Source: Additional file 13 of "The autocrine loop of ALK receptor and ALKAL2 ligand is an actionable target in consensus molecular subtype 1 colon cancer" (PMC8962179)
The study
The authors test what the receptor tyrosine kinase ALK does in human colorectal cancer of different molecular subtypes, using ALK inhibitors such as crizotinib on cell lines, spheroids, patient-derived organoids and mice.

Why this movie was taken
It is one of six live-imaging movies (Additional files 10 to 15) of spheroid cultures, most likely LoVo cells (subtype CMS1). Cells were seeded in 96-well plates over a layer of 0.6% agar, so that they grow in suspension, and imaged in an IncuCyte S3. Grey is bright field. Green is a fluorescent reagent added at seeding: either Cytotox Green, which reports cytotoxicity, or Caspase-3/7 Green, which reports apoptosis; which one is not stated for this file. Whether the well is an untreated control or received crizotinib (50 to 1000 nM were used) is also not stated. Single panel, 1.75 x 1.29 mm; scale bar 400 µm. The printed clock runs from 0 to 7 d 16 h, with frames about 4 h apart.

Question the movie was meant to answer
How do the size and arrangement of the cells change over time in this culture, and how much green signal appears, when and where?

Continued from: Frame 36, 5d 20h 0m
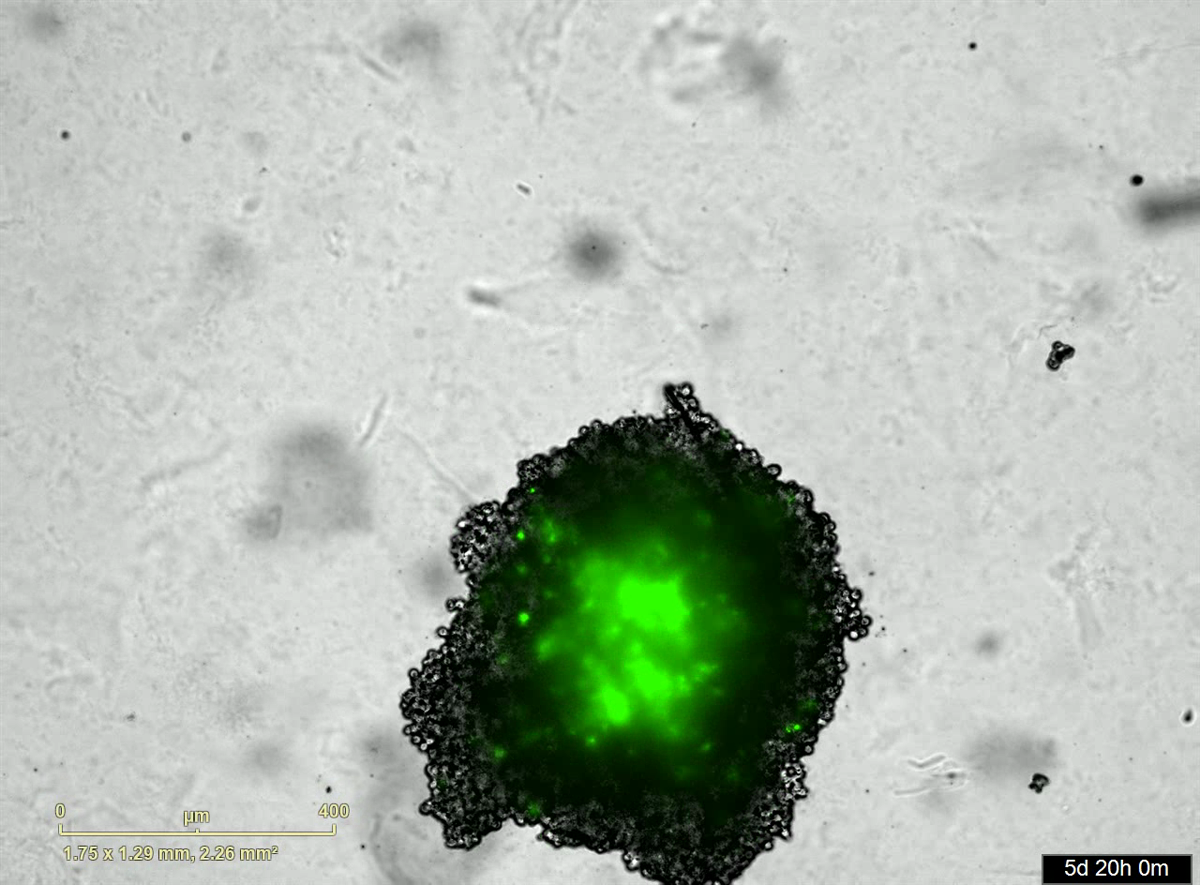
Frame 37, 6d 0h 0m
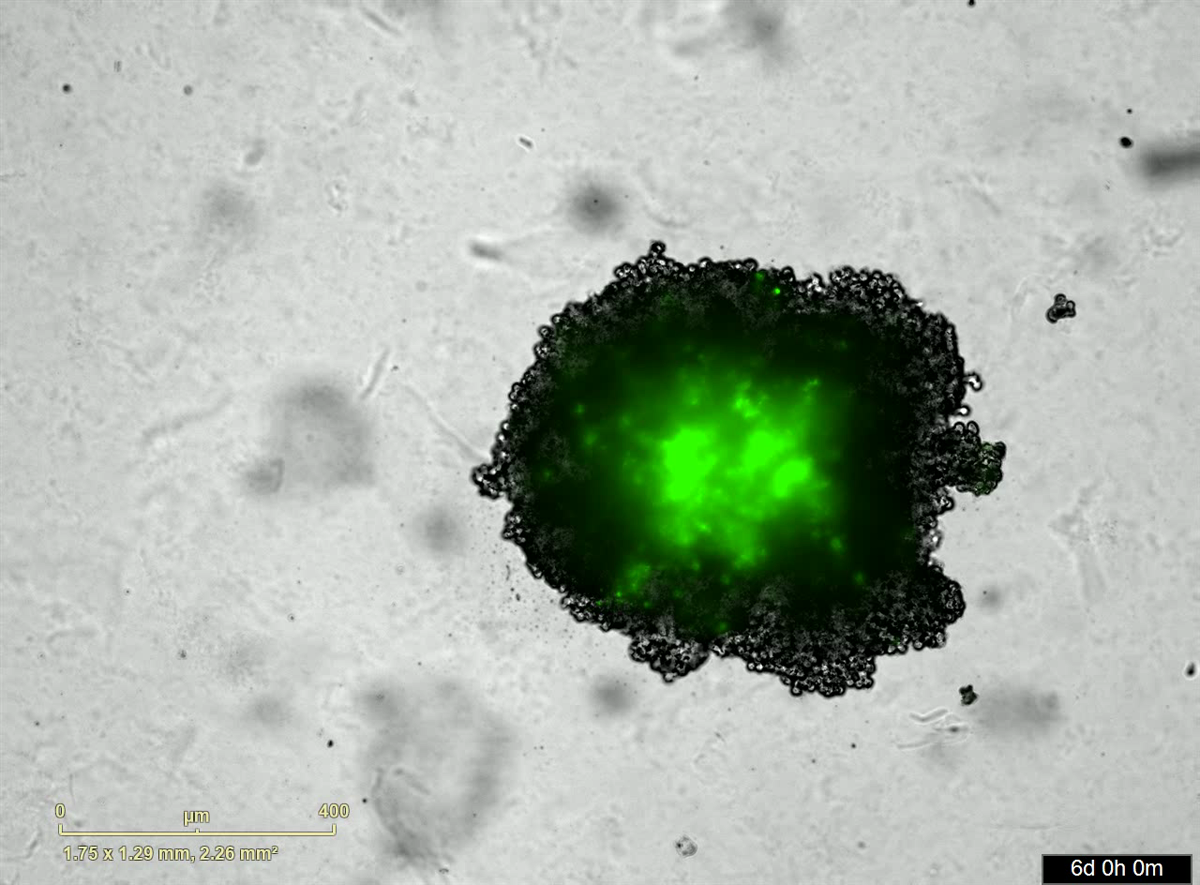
The aggregate has been carried and turned as one body, and it is still growing. It drifts roughly 250 µm relative to settled debris and turns by about 100°: the cell-covered fibre corner, the small side lobe, the edge bump and the death-reporter patches all keep their order around the mass. Its junctions therefore still withstand this movement, which probably comes from the fluid. Its projected area is about 8% larger than at 5d 16h, when it was last wholly in view, so division in the outer cells probably continues at much the earlier pace.

The body is about 770 µm long including a projecting clump and 660 µm across. The clump, weakly labelled except for a speckled tip and held by a narrow neck, lies on a flank that was smooth at 5d 16h, so it was probably captured within the last 8 h, arriving from outside the field. It is too small to explain the enlargement.

The death reporter remains central, with its patches somewhat more distinct and the zone hardly wider, at about 310 by 280 µm. Its summed signal is nearly unchanged, so a change in depth or focus may explain the sharper patches. The nearly continuous weakly labelled shell still fits supply limitation, and the outer cells still show no wave of death.

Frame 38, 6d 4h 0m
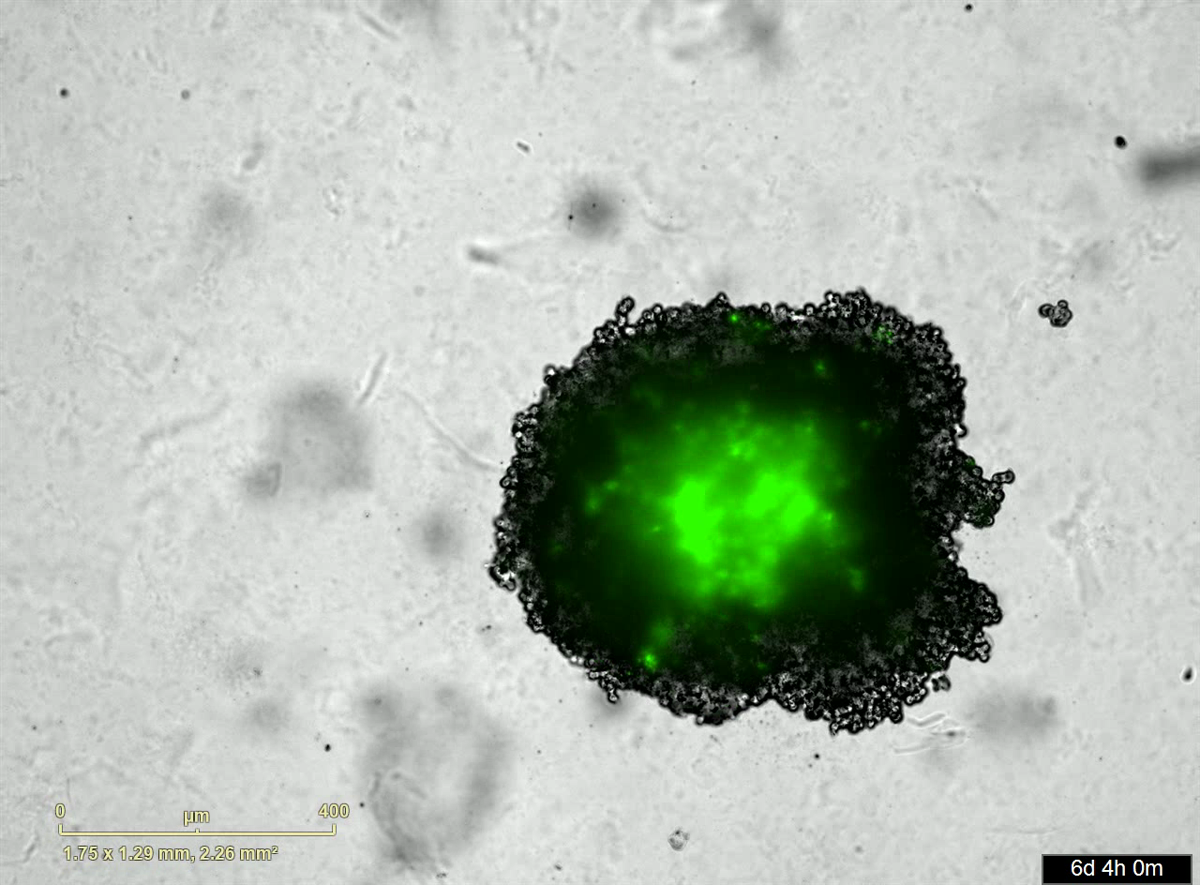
The aggregate stays intact and keeps growing steadily, and death inside it advances slightly. It drifts only about 70 µm and turns about 10°, much less than before. Its projected area rises by about 4% in these 4 h, close to the pace of the previous day, although its length hardly changes because the projecting clump is being drawn in. Division in the outer cells is the likely cause.

The projecting clump sits closer to the body on a broader base, so its cells are probably being incorporated by adhesion and tissue tension, although slight tilting could also hide the neck. A small loose cluster now lies against or very near the lower flank.

The death reporter keeps the same two-part core, still about 300 µm across at its brightest, but its patches look more blended, as a change in focus or depth would also produce. Its summed signal and labelled area rise by about 6-8%, the first increase after most of a day without one, so a little new internal death is possible; one interval is too short to be sure. A few foci lie in the outer cells, too few to suggest that death is spreading through the weakly labelled shell.

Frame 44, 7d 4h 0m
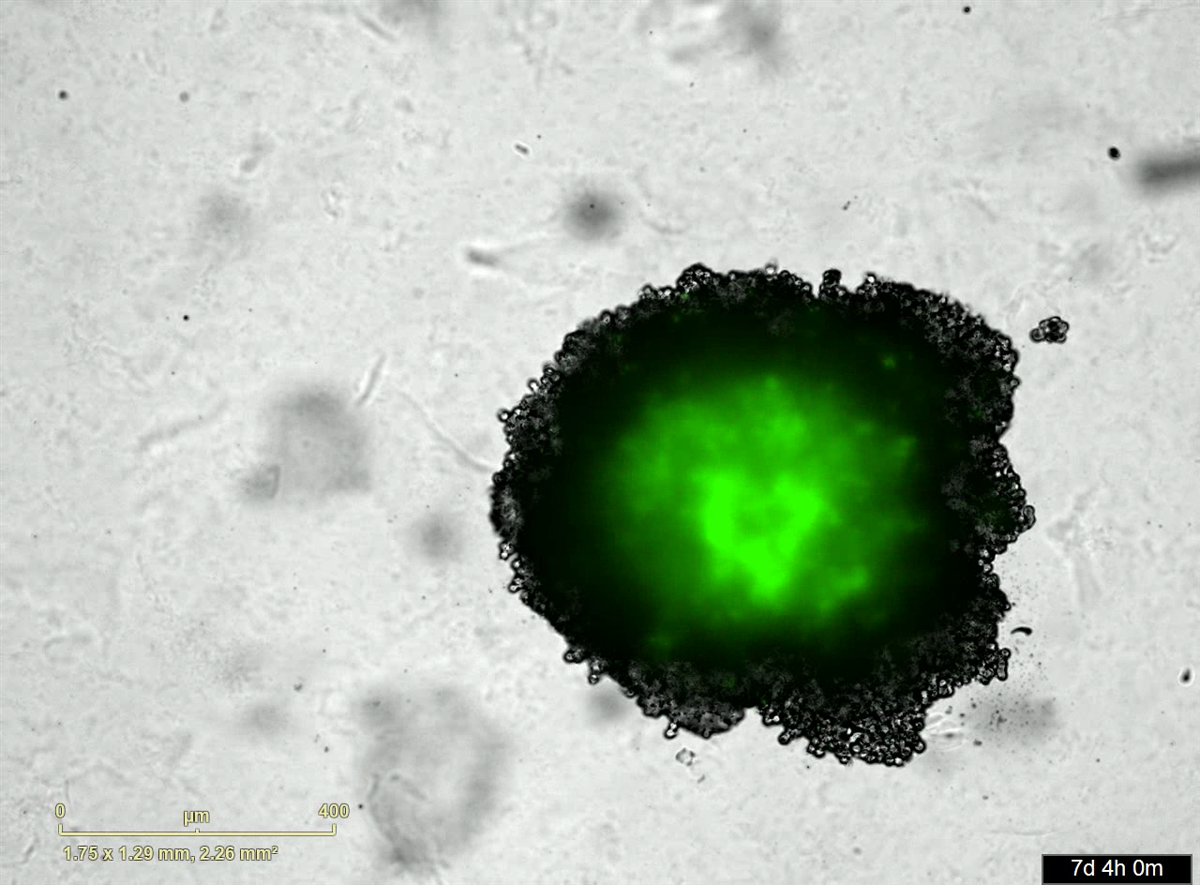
The aggregate continues its steady outward growth, but the death signal now rises faster than its size. Its projected area rises by roughly 15-20% over the day, to about 785 by 720 µm. It barely turns and captures only a tiny cluster, so proliferation is the likely cause, though flattening could add. Its cells also partly fill the side notches, and the projecting clump becomes a broad part of the flank by 7d 4h, as incorporation through adhesion and local growth would produce.

The death reporter widens with the mass, from about 300-380 µm to 375-430 µm across, while the weakly labelled shell stays close to 155 µm deep. The summed signal rises by about 30%, so the increase is not only light spreading from an old core; more cells have probably died or become leaky inside, reversing the earlier trend in which growth diluted the signal. A core expanding behind a shell of constant depth is what limited oxygen and nutrient supply would produce, so that explanation is now stronger. The smoother signal and fading outer foci also suggest more scattering through thickening tissue, which may exaggerate the spread. The outer cells still show no wave of death.

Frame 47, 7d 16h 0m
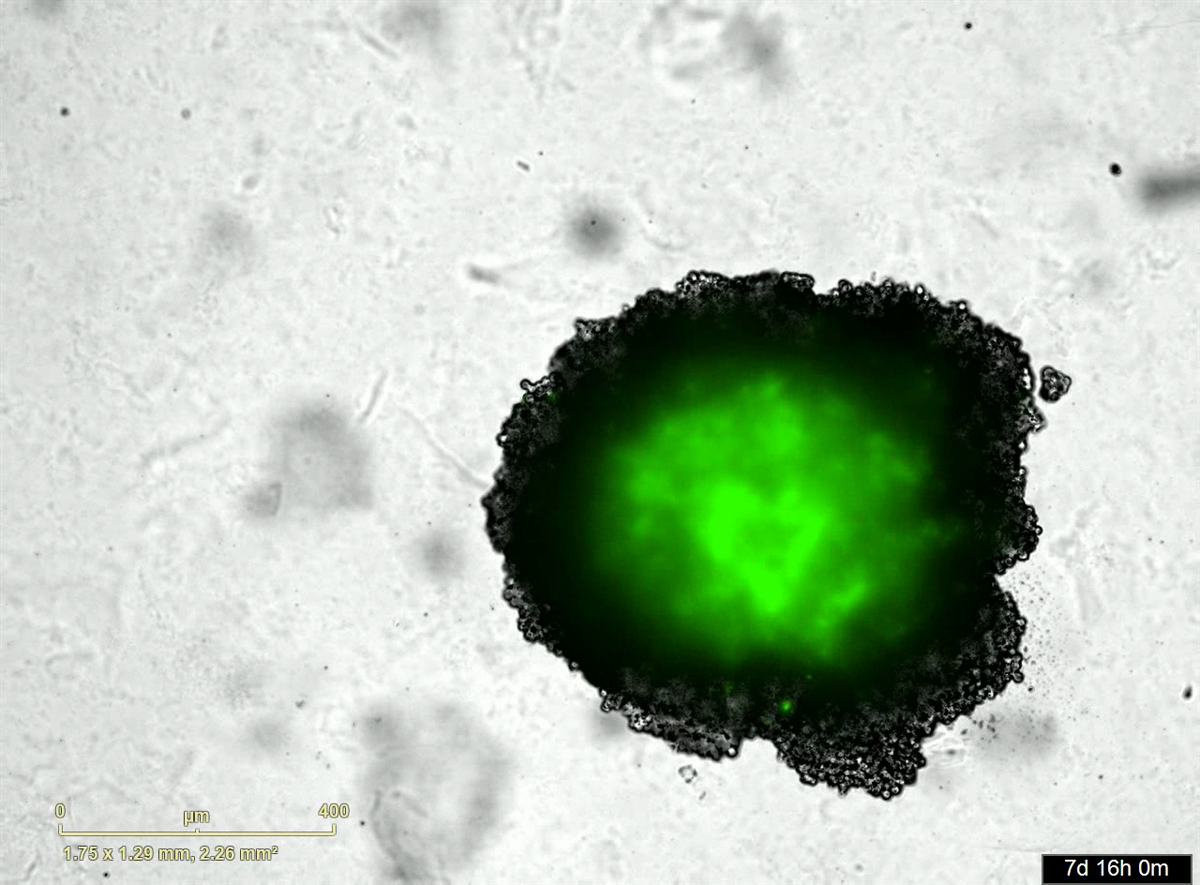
The aggregate is still growing at the end, probably by division in its well-supplied outer cells, while death inside it is increasing faster. Its edge advances by roughly one cell diameter on nearly every side, to about 810 by 770 µm, with almost no turning and no capture. One side notch fills, but others remain and the surface stays cobbled, so compaction never catches up. A small clump now lies beside the flank without clearly joining.

The death-reporter core widens to about 430-480 µm and brightens between patches that keep their positions, so signal is being added around older regions. The summed signal rises by nearly 30% in 12 h, against about 9% for projected area, which scattering alone would not produce. The weakly labelled shell is now roughly 130-165 µm deep, thinning slightly. Further death at its inner boundary, where supply should fail first, would fit, although scattered light may exaggerate the widening. One shell focus, faint by 7d 8h, brightens by 7d 16h, probably a single cell or small group dying. Outer survival therefore persists, but without knowing the treatment, ALK's contribution cannot be judged.

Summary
Carcinoma cells without a grippable substrate live or die according to their contacts, survival signalling and supply. Here probably LoVo cells start as loose clumps already containing dying cells (0d). The largest join into one mass by about 16 h, and nearly all nearby clumps then disappear, some captured. The mass turns and drifts without breaking, so its junctions hold, although lobes and a cobbled surface show weak compaction. From 3d its projected area rises about 3.6-fold, to about 810 by 770 µm at 7d 16h, without a pause: its mean radius grows by 30-50 µm per day, slowing a little after 6d. Captured clumps are too small to explain this, so proliferation is the likely cause, though no division is resolved. Death spreads until about 2d, then growth dilutes it: the labelled zone hardly enlarges from 3d to 5d 20h while a weakly labelled shell thickens around it to about 155 µm. After 6d 4h the relation reverses, and the core enlarges and brightens faster than the aggregate grows. Limited oxygen and nutrient supply would explain this late core, while outer cells sustain growth.

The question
The movie answers this partly. Size and arrangement are clear: scattered clumps (0d) become one lobed aggregate (3d), which enlarges and rounds (5d 4h to 7d 16h). Death reporter is present at the start, fills most of the interior by 2d, forms off-centre patches around 4d to 5d 4h, and becomes one compact zone from 5d 20h, inside a shell about 145-155 µm deep. That zone widens from about 300 to 430-480 µm between 6d and 7d 16h. Its summed signal rises by about 80% over that time, so more cells have probably died, but they cannot be counted, because thick tissue scatters light and stacks signal from different depths.

The companion movies help with the missing labels. Only Additional file 10 grows in the same way, to about 0.41 mm² against 0.48 mm² here; in files 11, 12, 14 and 15 the aggregates stay much smaller, are labelled almost to the edge and mostly lie among debris. In another study, untreated LoVo spheroids looked frayed, whereas crizotinib made them smaller and more compact [PMC8186796]. This well is therefore probably an untreated control, or a dose with little effect. Files 13 to 15 begin with many brightly labelled cells and files 10 to 12 with very few, so the two sets probably carry different reagents; early labelling of cells damaged at seeding would fit Cytotox here, but this is a guess. The mode of death remains open, and the movie alone shows no role of ALK.

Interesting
1. Strong cohesion with weak compaction. The mass survives turns of about 60° (5d 4h) and 100° (6d) yet keeps its notches. Junctions may hold cells without coupling well to contractile actomyosin. The observation is firm, the mechanism a guess; crizotinib raised E-cadherin and compactness in LoVo spheroids elsewhere [PMC8186796]. Stain E-cadherin, α-catenin and phospho-myosin, and activate or inhibit contractility.

2. A shell that thickens, then stops. The weakly labelled shell deepens from about 45 µm (3d) to 155 µm (5d 20h) around a labelled zone of nearly constant area. It then stays at about 145-155 µm while that zone doubles, suggesting a diffusion limit. Confidence is moderate: scattering may inflate the core, and in other spheroids a core can die despite sufficient oxygen and glucose [PMC2001348]. Section spheroids for pimonidazole, Ki-67 and cleaved caspase-3, and vary oxygen and glucose.

3. Clearing of the outer tissue. The lobes lose diffuse signal by 4d 16h, and edge foci become fewer by 5d 20h, while summed signal stays level from 5d 4h to 6d 0h. Inward tissue flow may carry dead cells to the core, as it carries beads into other spheroids [PMC7455028]; living neighbours may engulf them, or new cells may simply cover them. Confidence is low. Track sparsely labelled nuclei and the death reporter by light-sheet imaging, and block engulfment.

